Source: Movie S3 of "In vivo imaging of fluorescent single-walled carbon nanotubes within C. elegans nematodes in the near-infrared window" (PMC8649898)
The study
The authors feed C. elegans with DNA-wrapped single-walled carbon nanotubes, which fluoresce in the near-infrared, to test them as imaging probes inside the worm, and check whether they affect the animals.

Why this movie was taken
It is part of the biocompatibility assay. Ten synchronized adult wild-type (N2) worms were placed on a growth-medium plate spread with 0.5 mg/L (GT)15-DNA-wrapped nanotubes, kept at 20 °C, and filmed after 4 h of exposure. Single brightfield panel, greyscale, 20x objective on an inverted microscope; no fluorescence is shown, so the nanotubes are not visualised. The clock printed at top left is in milliseconds, from 0 to 107880 (about 108 s). Scale bar 100 µm. Many frames are repeats. The paper does not say whether the stage was moved during filming.

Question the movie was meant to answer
Do worms move after 4 h of exposure to the nanotubes, and how?

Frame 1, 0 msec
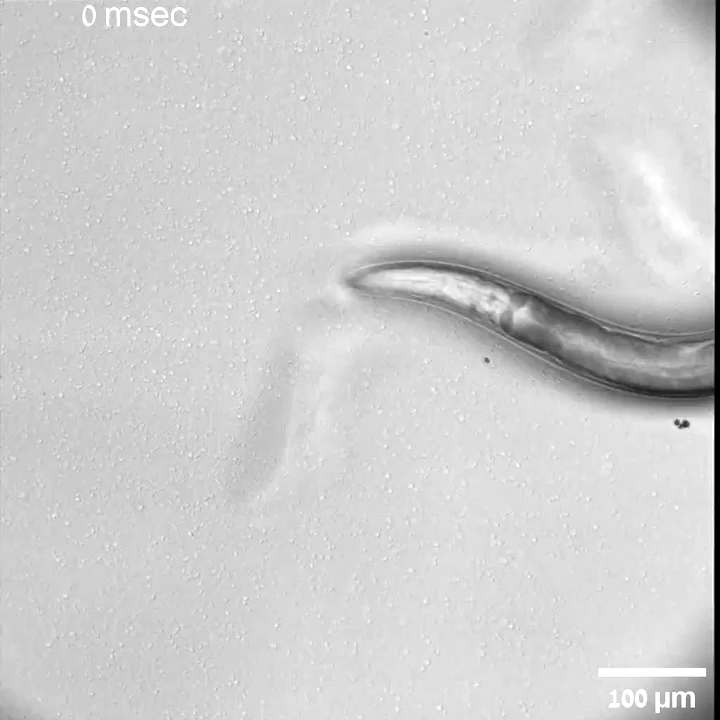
The animal is an adult *C. elegans* lying on its side on agar, and the movie tests whether its locomotor system still works after 4 h on nanotubes. From other work, crawling is known to come from dorsal and ventral body-wall muscles contracting alternately: cholinergic motor neurons excite one side while GABAergic neurons relax the other, and stretch feedback helps pass each bend along the body. Pressurised fluid and the elastic cuticle resist these contractions, and interneurons set forward or backward travel. Toxicity to nerve, muscle or energy supply could slow or distort this wave.

The tapered end in view is the head. Its pale pharynx runs about 150 µm from the nose to a constriction, where the darker intestine, rich in storage granules, begins. The pharynx normally pumps food into the gut, the likely route for swallowed nanotubes, though none are visualised here.

The body holds a smooth, shallow S, and its outline and gut look intact, so it has the posture of a crawling worm, but a still cannot show movement. A faint furrow in the agar starts at the nose and turns sharply away. It is probably a crawling track; this worm may have backed out of it, or another may have left it.

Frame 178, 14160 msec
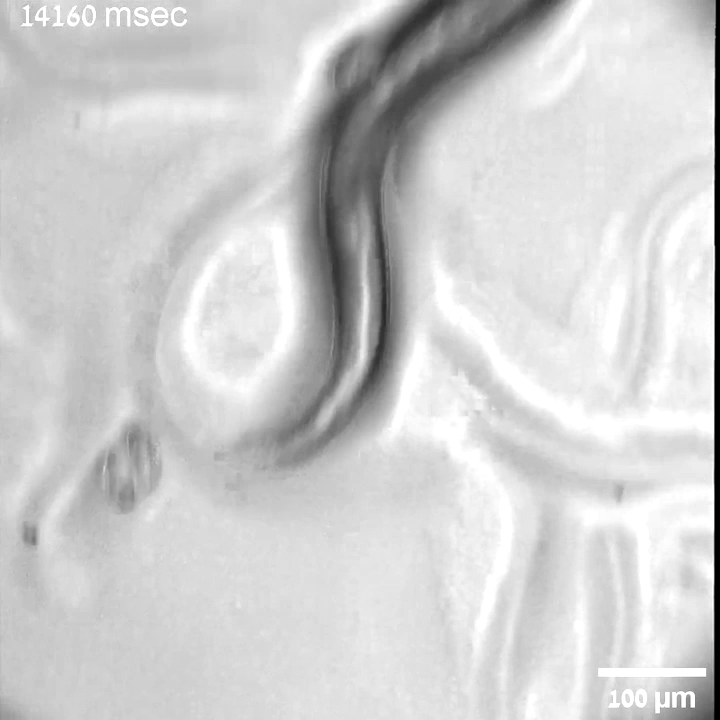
The worm's locomotor system repeatedly switches direction and drives two deep coils. Measured against the laid eggs and debris beside it, the worm swings its head, then backs up roughly 400 µm between about 2.4 and 4.3 s (about 200 µm/s), pauses, and backs another 200 µm or so by 6.2 s. Its head then curls deeply, and by 9.4 s the body slides through an omega-shaped loop. At once it reverses again, drawing nearly 300 µm of body back by 10.3 s. The head then curls more tightly to the same side, crosses over its own body by 11.8 s and drives out of the ring, leaving a fresh groove. By 14.2 s the tail is sliding back onto that groove, so a further reversal has begun.

In other work, AVA-type interneurons drive reversal through A-type motor neurons, and head circuits then bias a strong ventral contraction. Coils in which the head fully crosses the body are called delta turns, which over-turn through the ventral side to reorient the worm dorsally (PMC5030097); the ring looks like one. Both curls here are probably ventral, if the notch beside the eggs is the vulva. Such sequencing needs working command circuits, motor neurons and muscle, arguing against paralysis in this animal, though not excluding subtler toxicity. Egg laying itself was not seen.

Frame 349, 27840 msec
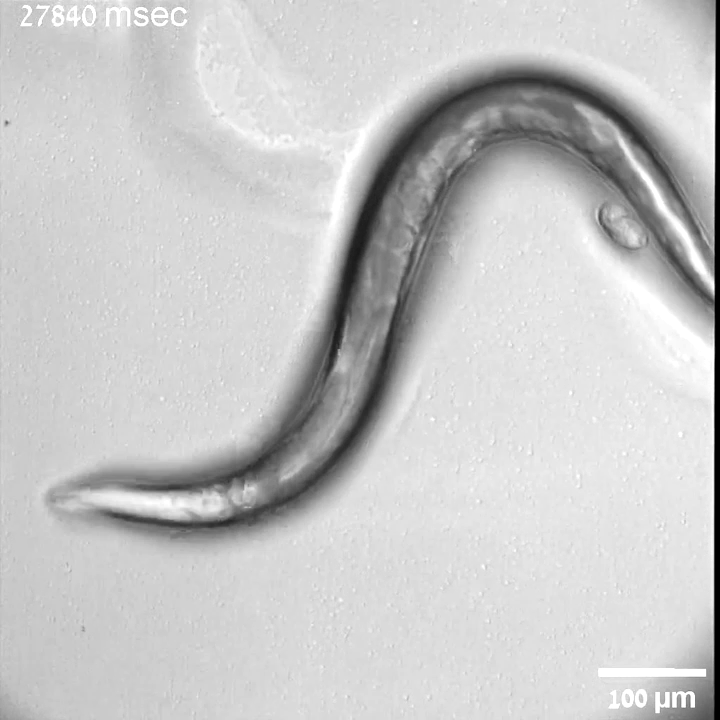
The worm strings together two more backing-and-turning manoeuvres and lays an egg between them. It first backs up several hundred micrometres by about 16.1 s, at roughly 400 µm/s when fastest, and its head curls into the old loop. It then crawls forward around the loop, its tail leaving a thin trace, and heads off on a new course onto smooth agar.

Between 22.1 and 22.3 s one egg appears on bare agar against the flank inside the curl, roughly where the vulva lies, while the worm crawls forward. It was almost certainly laid then, although expulsion itself falls between frames, and it supports the earlier ventral reading. In other work, HSN neurons drive egg laying and also raise forward speed around it (PMC10081309), so laying during a forward run is expected.

From about 23.8 to 25.9 s the worm backs up again, by roughly 230 µm, leaving an empty groove. Its front half then swings ventrally into a shallower turn, and by 27.8 s it is crawling forward at about 180 µm/s on another course.

Repeated switching suggests that command circuits and muscle still coordinate. Frequent reversals resemble local search, but could reflect irritation, which needs comparison with controls.

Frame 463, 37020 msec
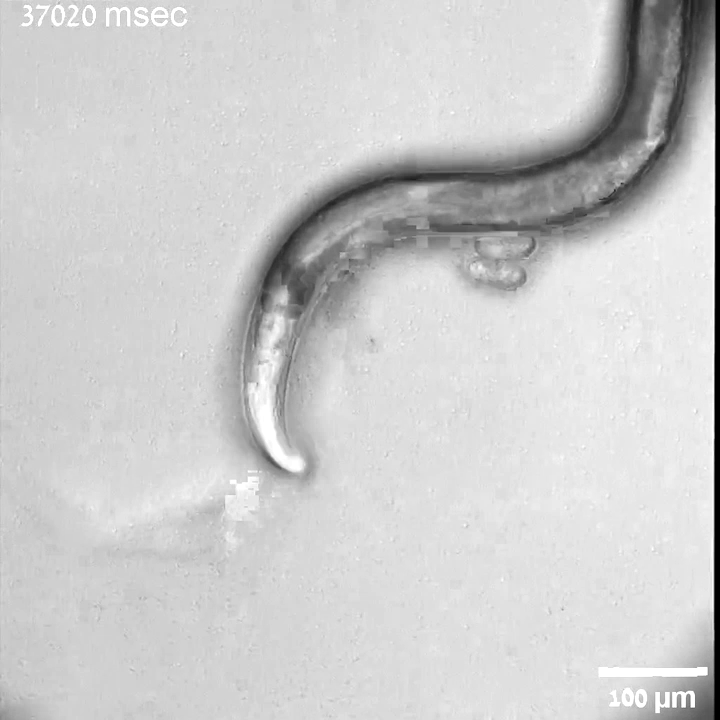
The reproductive circuit shows its output again alongside locomotion. Between 29.3 and 31.0 s the worm crawls forward roughly 270 µm, at about 155 µm/s, and two eggs appear together between 30.3 and 30.5 s against its ventral side, just behind the bright mid-body notch about 540 µm from the nose. Their patch of agar had been bare, so they were almost certainly laid there as the vulva passed, though expulsion itself is missed. In other work, serotonergic HSN neurons drive vulval muscles to release eggs in bursts, so egg laying probably still works in this animal.

The worm then reverses from about 31.7 s. With the eggs as a fixed landmark, the notch slides backward past them by about 270 µm in a little over 5 s, in stops and starts and with a brief forward push near 32.9 s, while the retreating nose leaves an empty groove. On average this is several times slower than the first reversal, so backward drive seems graded rather than failing. By 37.0 s the nose hooks toward the egg side, perhaps starting another ventral turn.

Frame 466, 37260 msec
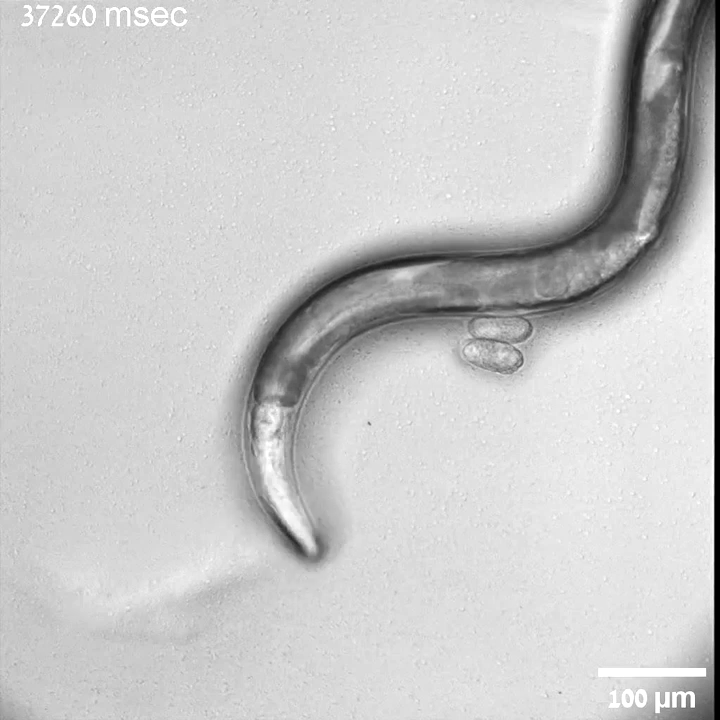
The worm has probably all but paused between backing up and its next move, while its head muscles keep the front bent ventrally. Over this quarter second the eggs shift along with the body, so nearly all the apparent travel is a stage shift. Measured against the eggs, the trunk barely moves, but the nose sweeps roughly 15-20 µm toward the ventral side, and its sharp tip hook opens into a smoother arc through the pharyngeal region. In other work, the head has its own motor neurons and can bend while the trunk is still. This could begin a turn or be ordinary searching, and blocky compression in the earlier frame blurs small trunk movements.

Just ahead of the presumed vulva, a rounded outline about the width of a laid egg is now clear inside the body. It is probably an embryo held in the uterus, so the animal likely has more eggs to release.

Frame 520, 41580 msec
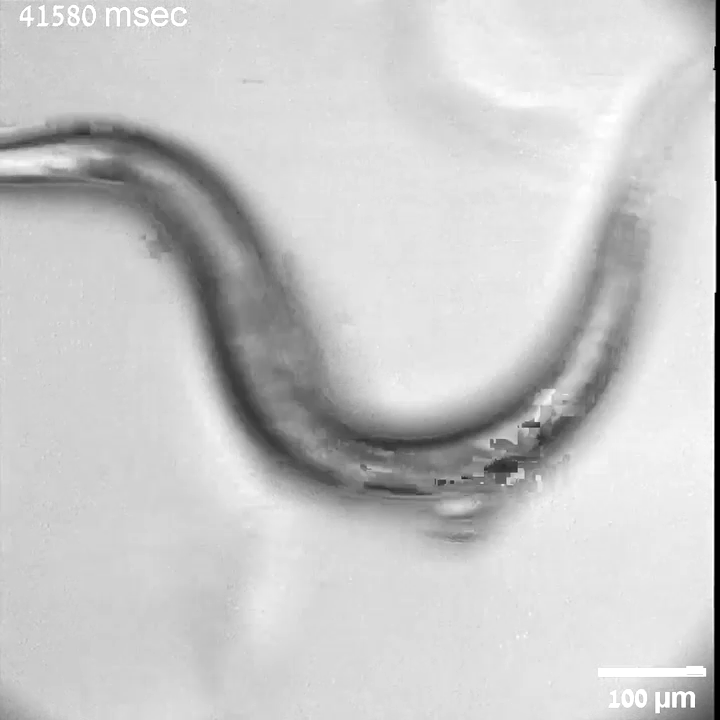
The worm resumes its reversal, then switches to forward crawling on a new course. Measured against the eggs, it backs up roughly another 150 µm in the first 1.2 s, faster than before, so the apparent pause was brief. The retreating head leaves an empty groove and straightens, so the ventral hook did not become another omega turn. Instead the head bends away from the egg side, presumably dorsally, as forward travel begins by about 39.4 s.

The trunk then follows the head through this bend, at roughly 120 µm/s at first and nearer 200 µm/s from 39.9 s, while the head adds the opposite bend and the tail leaves a groove. In other work, AVB-type interneurons drive forward crawling through B-type motor neurons, whose sensitivity to bending helps pass each curve backward. Clean propagation suggests that both muscle sides and this coupling still work.

The vulva is carried back toward the two eggs, but no new egg is recognisable; compression smearing obscures this region at the end.

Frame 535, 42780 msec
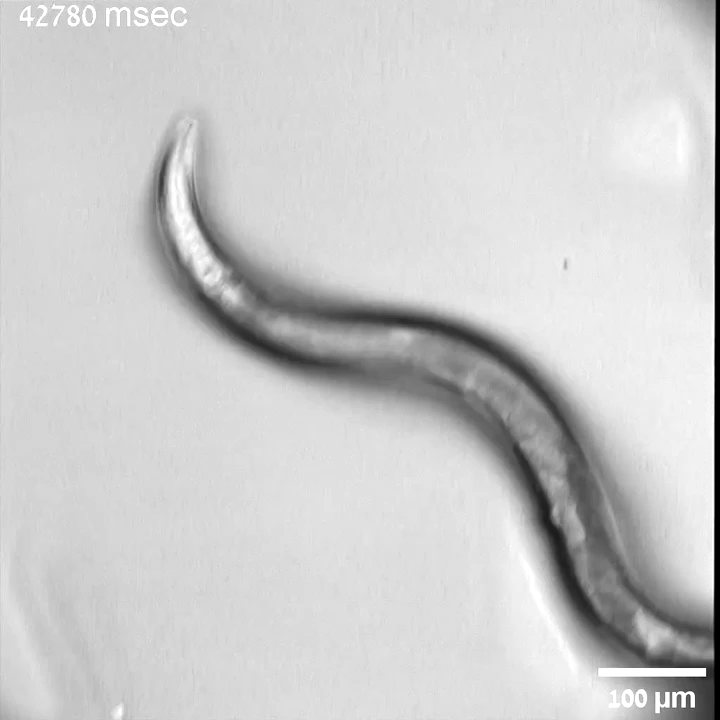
The worm keeps crawling forward, and its head starts the next bend of the wave while the trunk follows through the previous one. The apparent sideways and vertical leaps are stage shifts. Measured against fixed debris on the agar from 42.06 s on, the nose and the rear of the pharynx each advance roughly 110 µm in 0.7 s, or about 150 µm/s, slightly below the pace just before.

The head makes small swings on the way, then turns more firmly toward the presumed dorsal side, and this curve now extends behind the pharynx. The bend behind it stays nearly fixed on the agar as the body slides through, so muscle force becomes thrust with little slip. In other work, head motor neurons such as SMD and RMD drive such swings, and stretch-sensitive B-type neurons relay them backward.

Lumpy, rounded contents in the ventral mid-body probably include embryos. No new egg is seen, though blocky compression hides that flank for part of the interval.

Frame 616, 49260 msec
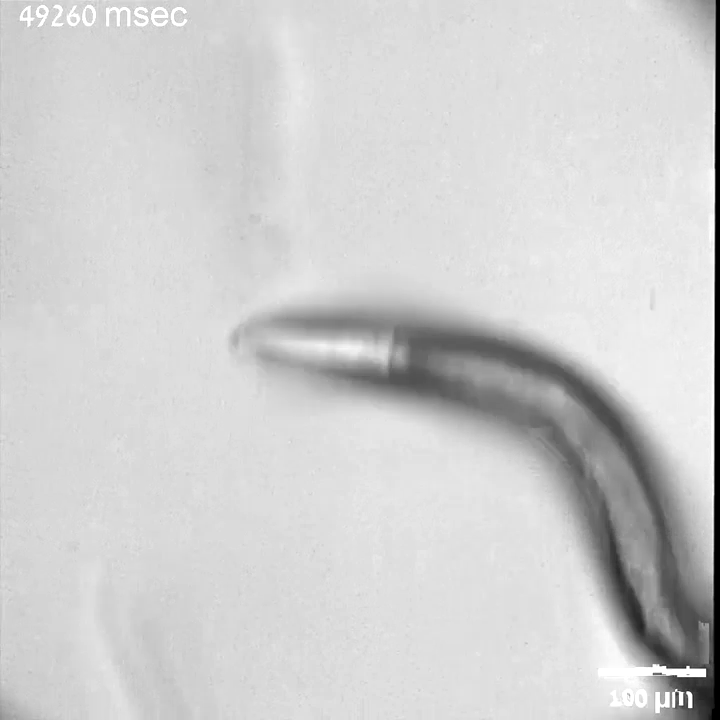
The worm ends its forward run, pauses and backs up again, then bends its head toward the presumed ventral side. Measured against the debris speck, the nose first advances roughly 130 µm in 1.2 s. From about 44 to 46.4 s the trunk is nearly stationary while the nose swings to and fro, ventrally at 44.9 s, dorsally at 45.4 s and ventrally again at 45.9 s, so the head moves without the trunk. Head motor neurons probably alternate the neck muscles here while drive to the trunk is weak.

The rear of the pharynx then retreats at roughly 80-90 µm/s, and an empty groove is left ahead of the nose. By 49.3 s that retreat has nearly stopped, while the nose has swept about 90 µm ventrally. Blur makes the last measurement approximate.

Reversing along its own curves suggests that backward drive is again passing bends smoothly, probably through AVA and A-type neurons. The head bend could be the start of a ventral turn, but it is no omega loop yet. Frequent switching persists, and its cause remains open.

Rounded outlines in the mid-body, clearest during the reversal, strengthen the case for retained embryos; no new egg is seen.

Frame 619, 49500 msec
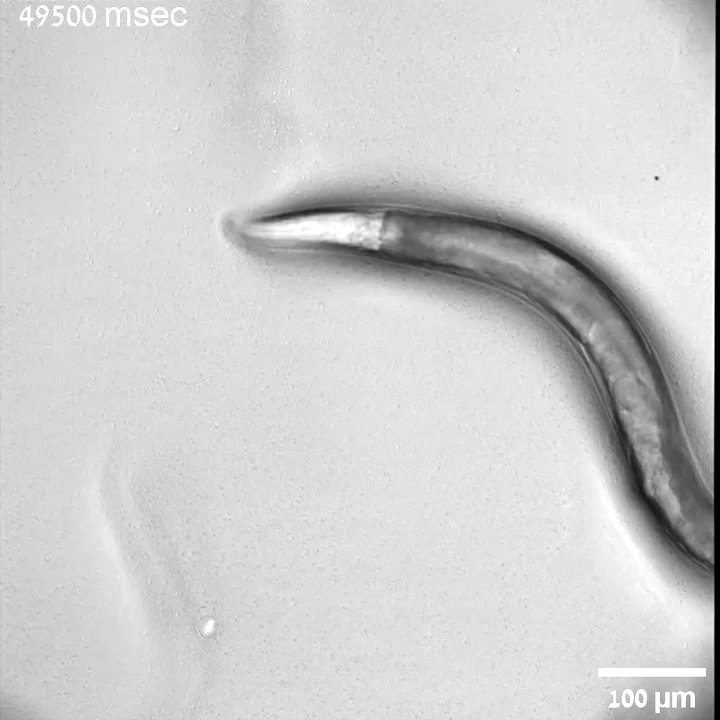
The worm is between movements, with its head and front trunk still held in the presumed ventral bend. Nearly all the displacement over this quarter second is a stage shift, because the debris speck moves with the body. Measured against the speck, the nose and rear of the pharynx move only about 10-15 µm forward, close to the blur limit. The reversal has therefore stopped and forward drive may be starting, but no omega turn is under way. The unchanged curvature suggests sustained ventral muscle tone, or a body held passively in its bend by the agar and cuticle.

The sharper view resolves granular gut and lumpy, rounded contents in the presumed gonad region, consistent with oocytes or embryos. A bright oblique line there lies only about 375 µm behind the nose, too far forward for the notch previously taken as the vulva, so it is probably an internal tissue boundary. No new egg appears beside the worm.

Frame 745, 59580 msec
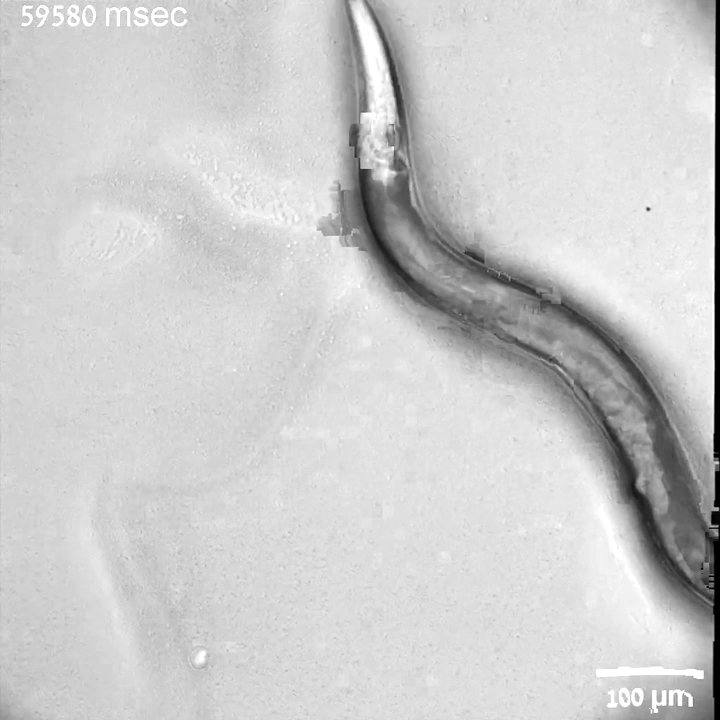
The worm runs through two forward-and-reverse cycles and then leaves on a dorsal course. Measured against the debris speck, its head first hooks dorsally at about 50.2 s, but the hook opens as the nose advances about 115 µm by 51.2 s and then swings ventrally. By 54.5 s the rear of the pharynx has backed up roughly 155 µm. The body next pushes forward around a deep ventral bend, but between 56.7 and 57.7 s it retreats about 250 µm along the same curve, leaving an empty groove. This is its fastest backing in the interval, at roughly 250 µm/s. Its head then hooks dorsally, and forward crawling carries the front trunk into that bend.

The ventral bend again fails to become an omega turn; instead, the head's bend after the second reversal sets the new heading. In other work, forward and backward command circuits inhibit each other, so these rapid alternations probably reflect repeated switching between them. Strong bends to both sides argue against one-sided muscle failure.

A notch roughly 540 µm behind the nose, on the presumed ventral flank, matches the vulva's earlier position. No new egg is seen.

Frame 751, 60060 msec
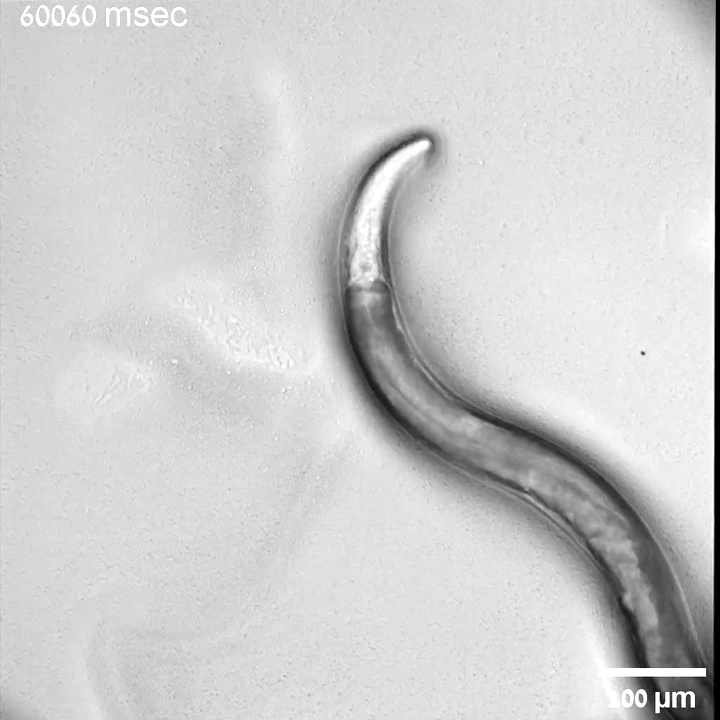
The worm keeps crawling forward slowly while its head muscles add a deep bend toward the presumed dorsal side. Much of the apparent retreat is a stage shift. Measured against the debris speck, the rear of the pharynx and the notch taken as the vulva each advance about 25-30 µm in 0.48 s, or roughly 55-60 µm/s, under half the pace of the earlier run. The nose, which had pointed slightly ventrally at the edge of view, sweeps about 75 µm dorsally. Its hook now extends the existing dorsal bend of the front trunk into one long curve.

The head therefore moves faster than the trunk follows, probably because dorsal head muscles contract strongly as ventral ones relax. This supports the earlier reading of a dorsal turn onto a new course, though the hook could still be a passing head swing. The trunk's opposite bend behind it is retained, so the travelling wave remains intact. No new egg is seen.

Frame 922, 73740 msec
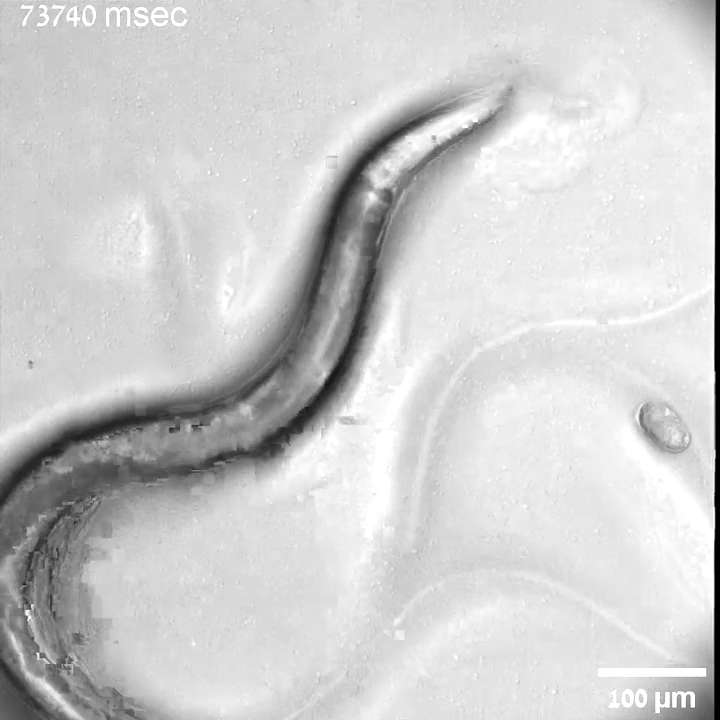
The worm abandons its dorsal course, backs up, then reorients through a deep dorsal turn. Measured against the debris speck, it first creeps forward about 60 µm to 61.3 s, then backs up in stages, by roughly 400 µm along its own track by 65.8 s, leaving an empty groove. The hook at 60 s was therefore a passing swing, not the turn suggested earlier. The head then curls dorsally, and by 69.2 s the trunk has followed it into an open C, with the vulva-like notch on the outer flank, 540 µm behind the nose. In other work, omega turns and deeper coils are ventral, whereas shallower turns go to either side (PMC5030097). This open C could be a large example of the latter, and it shows strong dorsal contraction. The body slides around a nearly fixed bend at roughly 120-135 µm/s, so thrust is preserved.

From about 73.0 to 73.7 s the pharynx slips back roughly 100 µm and the nose leaves its imprint and swings ventrally, another brief reversal.

The egg pair that comes into view near the tail sits exactly where the two eggs were laid at 30.5 s, relative to the same debris. A later single egg lies within about 40 µm of the one laid at 22 s, so it is probably that egg, nudged by the passing body. The worm has thus returned to its own egg patch, as expected of search that stays local, and no new laying is seen.

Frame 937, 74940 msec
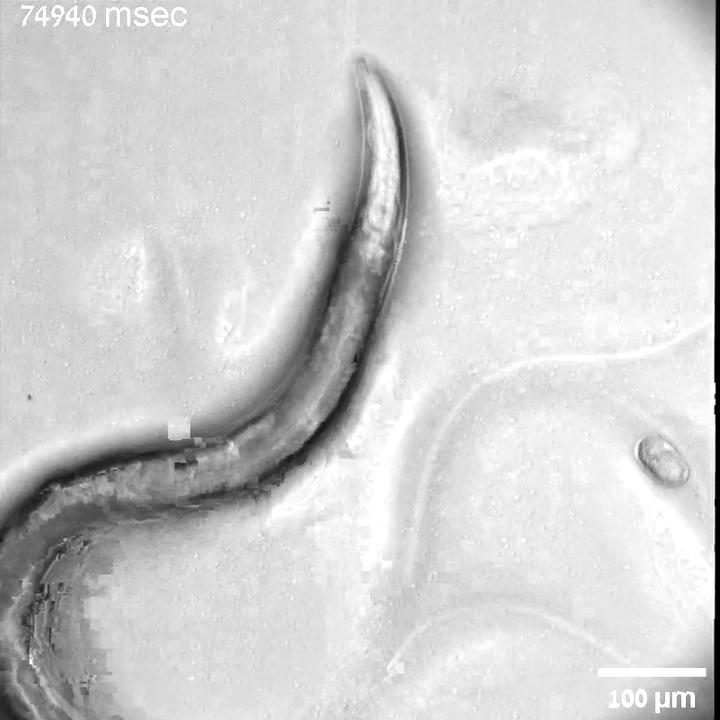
The worm has nearly stopped travelling while its head switches bend, from dorsal to ventral. Against the egg and the debris speck, the rear of the pharynx slips back only about 20 µm at first, so the brief reversal suggested earlier is ending. The nose then sweeps ventrally, covering roughly 80 µm in its fastest quarter second, and hooks tightly. By 74.7 s the hook has opened and the nose has pushed forward about 35 µm, while the pharynx recovers perhaps 10-15 µm, near the measurement limit. Head and front trunk now form one smooth ventral arc.

Ventral head and neck muscles have probably contracted as the dorsal ones relaxed, so fast antagonist switching still works in this animal. The uncurling is mostly head extension, and may be the first push of a new forward run on a ventral course. It could also be another passing swing, like the dorsal hook at 60 s. No new egg is seen, though compression obscures trunk movement.

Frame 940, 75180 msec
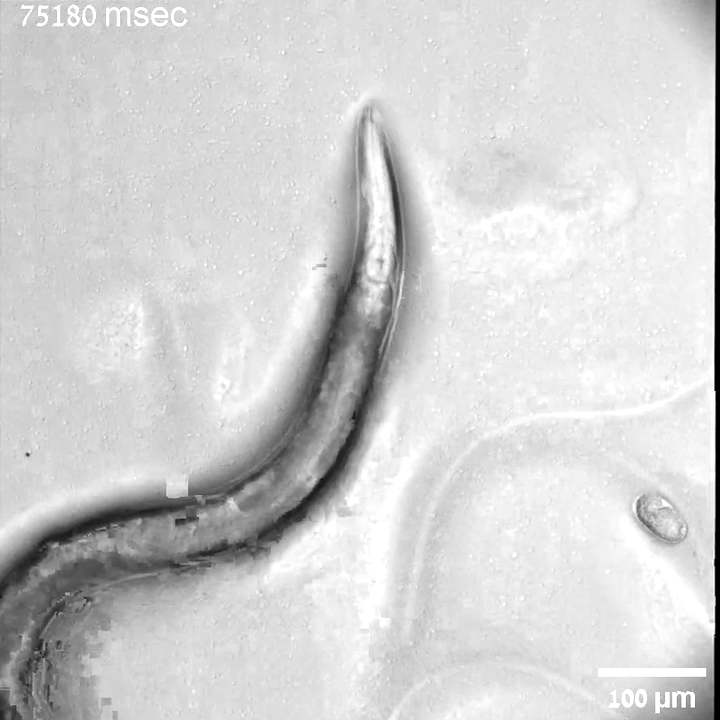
The worm is still almost stationary, and only its head is moving, relaxing a little out of the ventral bend. Nearly all the displacement over this quarter second is a stage shift, since the egg and the debris speck move with the trunk. Measured against them, the nose advances only about 10 µm and swings roughly 10 µm dorsally, continuing the uncurling. The rear of the pharynx and the trunk bend barely shift, although compression could hide a small slide. Ventral head muscles are probably easing, or dorsal ones beginning to pull, while trunk tone or friction with the agar holds the body's shape. A new forward run is therefore possible but not yet shown.

The sharper view resolves a rounded structure at the rear of the pharynx, roughly 150 µm behind the nose and just ahead of the intestine. It is probably the terminal bulb, whose grinder is known to crush swallowed bacteria. Its outline looks intact, but this view cannot show whether it is pumping. No new egg is seen.

